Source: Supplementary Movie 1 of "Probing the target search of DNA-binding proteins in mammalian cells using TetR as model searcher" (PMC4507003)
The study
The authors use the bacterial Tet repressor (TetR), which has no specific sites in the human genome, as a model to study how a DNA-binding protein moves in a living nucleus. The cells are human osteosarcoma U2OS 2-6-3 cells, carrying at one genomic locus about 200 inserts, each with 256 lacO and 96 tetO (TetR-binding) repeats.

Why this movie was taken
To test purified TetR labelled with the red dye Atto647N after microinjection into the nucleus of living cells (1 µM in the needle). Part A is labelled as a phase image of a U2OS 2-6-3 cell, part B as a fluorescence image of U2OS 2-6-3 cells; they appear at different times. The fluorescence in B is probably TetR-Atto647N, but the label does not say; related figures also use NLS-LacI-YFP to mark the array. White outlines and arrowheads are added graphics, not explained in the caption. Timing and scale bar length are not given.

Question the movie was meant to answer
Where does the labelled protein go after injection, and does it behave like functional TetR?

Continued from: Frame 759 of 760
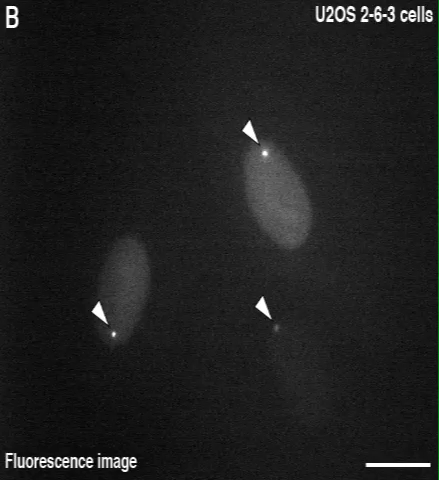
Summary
TetR searches the nucleus by diffusing and binding ordinary DNA weakly, and is held where tetO repeats are concentrated. No clock is given, so times are frame numbers. In the first cell, LacI marked the array at a small, phase-dense body (frame 41). The needle lay over the nucleus from about frame 187; around 225–227 it lifted, came back and pushed the nuclear contents apart, moving the array by about its own diameter. The array recoiled by about 257, but the nearest nucleolus stayed reshaped. By 317, TetR formed a focus at the LacI-marked array above a diffuse nuclear pool. Through 413 the focus stayed, and the apparent fading of the pool was mostly falling background haze.

In the second group, three nuclei were jabbed in turn: the first flashed phase-bright (about 489), the second had its near nucleoli paled (551–553), and the third barely changed (591). All kept oval borders. From 667 to 759, each held one TetR focus and the cytoplasm stayed dark; the first two had strong pools, the third a very weak one. Abrupt changes in focus sharpness probably came from focal depth. Fluid entry is strongly implied by the nuclear responses, but the wounds, TetR's arrival and its search were never seen directly.

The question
The movie answers partly, and more clearly for location than for function. TetR stays in the nucleus, spreads through the nucleoplasm and concentrates at one locus. Frames 317–413 are strongest, because TetR and LacI share the focus in the same nucleus. Frames 667–759 repeat the single-focus pattern in three more nuclei, where the dye is probable and no LacI reference is shown.

This is what functional TetR should do, and the lack of nucleolar enrichment argues against YFP leakage. This movie has no tetracycline release, no cell lacking tetO and no measure of exchange. A companion movie from the study supplies the first: after doxycycline, injected TetR leaves the array while LacI remains. In that cell dye is also visible in the cytoplasm, so nuclear retention here probably depends on where the protein was injected and on slow passage through pores. Slow leakage could be missed.

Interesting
First, one nucleus keeps a clear focus although its diffuse pool is roughly a tenth of its neighbours' (frames 667–759). The array may capture much of a small dose, leaving many tetO sites empty. I am fairly sure of the pattern but unsure of occupancy, because focal depth alters brightness. Calibrated z-stacks across a range of doses would test this.

Second, injection works as a mechanical test of the nucleus. In the first cell the array is pushed about 6% of the nuclear length and recovers half of this in some 12 frames, while nucleoli stay slightly rearranged (frames 227–285). The movement is clear; that it reflects elastic chromatin plus escaping fluid is a guess. Timed injections of known volume, with several marked loci, would test it. The nuclei most disturbed also held most TetR, so the response may report dose.

Third, the array coincides with a phase-dense body in the first cell, and the LacI focus and that body share the same small net shift after injection (frames 1–309). This suggests very compact chromatin, as known for this locus when silent (PMC2858074), although bound LacI could contribute. I am quite sure of the coincidence, less of the cause; the other cells show no convincing dense body. Imaging the body before LacI is expressed, and tethering an activator to open the locus, would test it.

